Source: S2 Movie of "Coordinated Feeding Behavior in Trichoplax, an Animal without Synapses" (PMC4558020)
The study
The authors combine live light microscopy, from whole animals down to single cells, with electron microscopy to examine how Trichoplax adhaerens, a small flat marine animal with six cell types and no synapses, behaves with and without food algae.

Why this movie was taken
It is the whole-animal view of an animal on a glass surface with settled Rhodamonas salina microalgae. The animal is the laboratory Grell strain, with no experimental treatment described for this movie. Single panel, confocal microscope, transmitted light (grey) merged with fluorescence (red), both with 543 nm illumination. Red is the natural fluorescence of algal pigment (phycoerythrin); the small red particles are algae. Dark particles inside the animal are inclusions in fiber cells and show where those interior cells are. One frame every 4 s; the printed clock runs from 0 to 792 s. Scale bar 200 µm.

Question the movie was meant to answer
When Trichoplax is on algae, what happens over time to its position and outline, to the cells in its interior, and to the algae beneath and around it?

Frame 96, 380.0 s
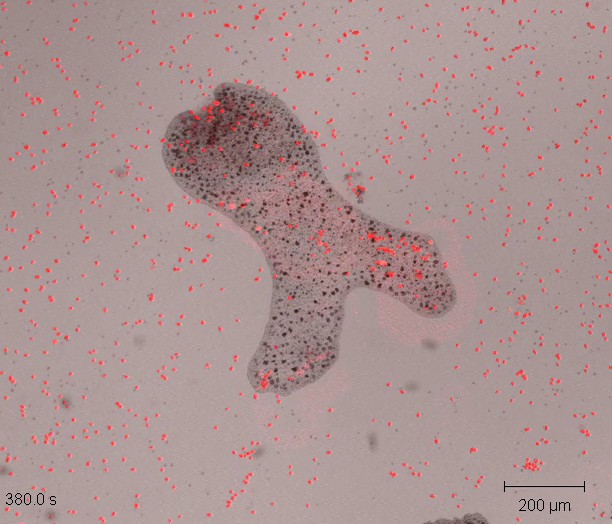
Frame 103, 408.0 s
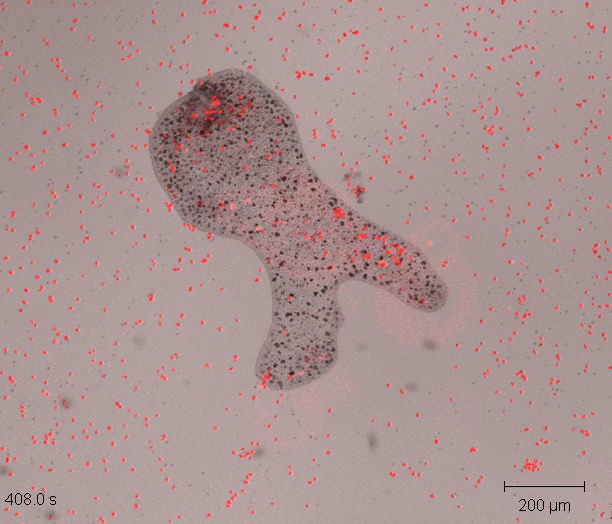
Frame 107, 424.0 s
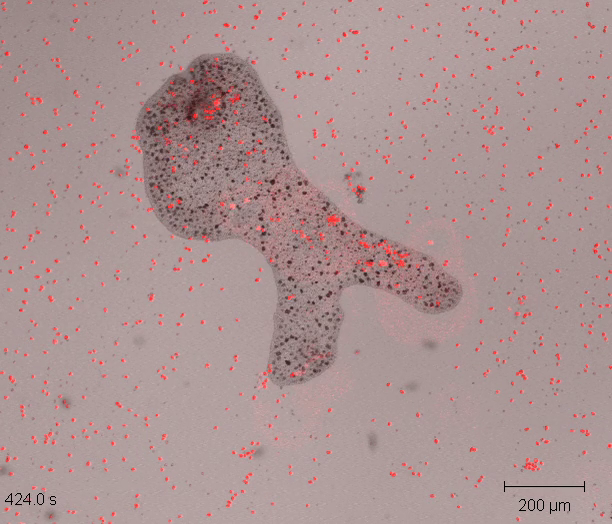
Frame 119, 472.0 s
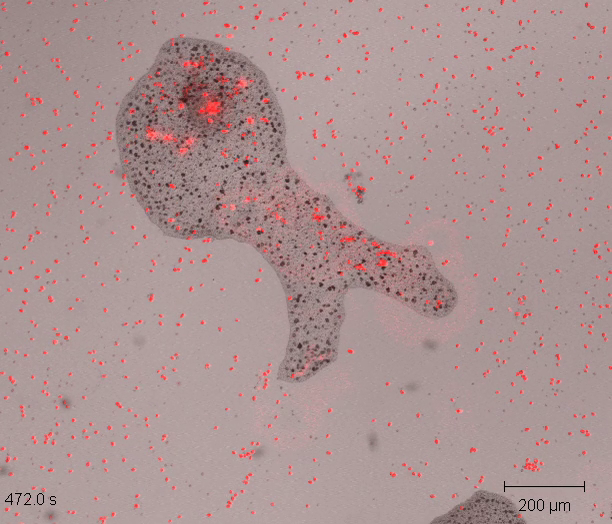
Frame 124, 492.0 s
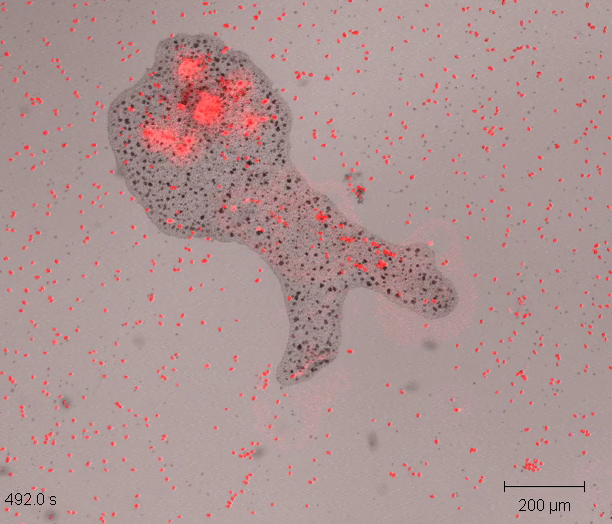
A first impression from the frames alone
One lobe feeds twice while the rest of the same animal stays out of the second meal. Seen: in the second meal the contraction and the phycoerythrin bursts (464-492 s) are confined to the leading lobe. The waist, flank and arm hardly move and release no new pigment, although compact algae are present in the waist and flank. The upper lobe had already lysed algae at 64-88 s, as had the flank, whereas the arm took part in neither meal. Inference: simple exhaustion of lipophil secretion after the first meal does not explain this, because a territory that had already secreted does so again. The responding territories are those that led the preceding glide, so local stopping, spreading or fresh contact with algae may set feeding competence region by region. Different condition of algae already exposed to the first meal is the main alternative.

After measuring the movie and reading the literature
Second meal happens only over new ground
In one animal without nerves or synapses, the whole body stopped for a second meal but algae burst only under the lobe that had just moved onto new ground; none of the algae seen elsewhere, on ground already covered during the first meal, burst.

Trichoplax feeds by stopping over algae and releasing granules from lipophil cells in its lower surface. The reader noticed that in the second meal only the leading lobe burst algae, and proposed that feeding competence is set region by region.

The limits come first. This is one animal with two meals; no granules are labelled, so silent secretion cannot be seen, and upper and lower algae cannot be separated.

The observation is real. From about 470 s, released pigment in the lobe doubles while waist, flank and arm stay flat; the flank held the densest algae, the arm almost none. There is no splice or drift. The halt itself is body-wide: all four regions stop together. Only a brief contraction of the lobe core is local.

Ground matters more clearly than region, but cannot be parted from it. All 4 second-meal foci lie on glass not covered in frames 1-62; 34 of 66 algae on new ground, and 0 of 31 on old ground, fall in the lysis area. The lobe stood on 91% new ground and the other regions on entirely old ground, with just 3 old-ground algae in the lobe. Of 19 flank and waist algae, 8 could be tracked to the first meal and all 8 were already under the animal; 6 of 14 algae at the foci could be tracked to outside it. Local triggering by new algae therefore suffices, but the cause is inferred.

Some results went against a simpler story. I had thought the spared algae were spared because they ride on the animal. They do move with the tissue, but so did 12 of 14 focus algae, and some spared ones are left at the retreating edge. Why they survive is unknown. Many algae were lost in tracking.

Did the same tissue feed twice? Flow places all 4 upper first-meal territories in the second-meal lobe; the fifth, in the flank, did not fire again. Second-meal tissue began a median 62 µm from a first-meal site, against 125 µm for tissue in general, with tracking error of 18 µm at the median and 60 µm at the 90th percentile. This speaks against exhaustion of a whole territory, not of single lipophils.

The source's Fig 2 is this movie and shows the lobe-confined second meal; its text states global pausing with local secretion, repeated in PMC5612019. S3 and S4 cannot test it. What remains new is a modest tracing of tissue and algae between two meals.

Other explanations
A. Regional competence set by stopping, spreading or travel (the reader's idea), about 0.13. For: 4 of 4 foci are in the leading lobe, whose core alone contracts. Against: stopping was body-wide, not local. Not excluded, because travel and new ground are confounded.
B. Exhaustion in the flank only, about 0.10. For: the 1 flank site fired in meal one and not in meal two. Against: 4 of 4 upper-lobe territories lie in the part that fired again, though near the limit of tracking.
C. Secretion did occur beneath flank and waist but the survivors were resistant, mucus-bound or on the back, about 0.10. The required test, a granule label, is absent from S2.
D. Artefact of focus, bleaching or splicing, about 0.02: background and unresponsive regions are stable.

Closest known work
PMC4558020 (source, opened) is nearest: same second meal in Fig 2, same local secretion in a global pause. Left as new: tissue and algae followed between the two meals in this one animal.
PMC5612019 (opened, passages): contrasts uniform ciliary arrest with highly localized lipophil secretion; no two-meal regional map in passages read.
PMC10133484 (opened, passages): repeated whole-body feeding cycles; regional lysis not found in passages read.
PMC6737977 (opened, passages): digestive enzymes in lipophils, mucus around lysed debris.
PMC12855814 (opened, passages): pulsed acidification of feeding grooves.

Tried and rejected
Low algal supply in the flank: rejected. Splicing or drift: rejected. Being carried by the animal, or lying on its back, as the reason for sparing: not sustained, since 12 of 14 focus algae also moved and some spared algae were left at the edge. The idea that only new ground was lysed in meal one too: not testable, because 2 of the 5 first-meal sites were already covered in frame 1 and the other 3 by frame 4. Block matching of tissue in the waist gave implausible jumps; dense flow with a forward-backward check replaced it.

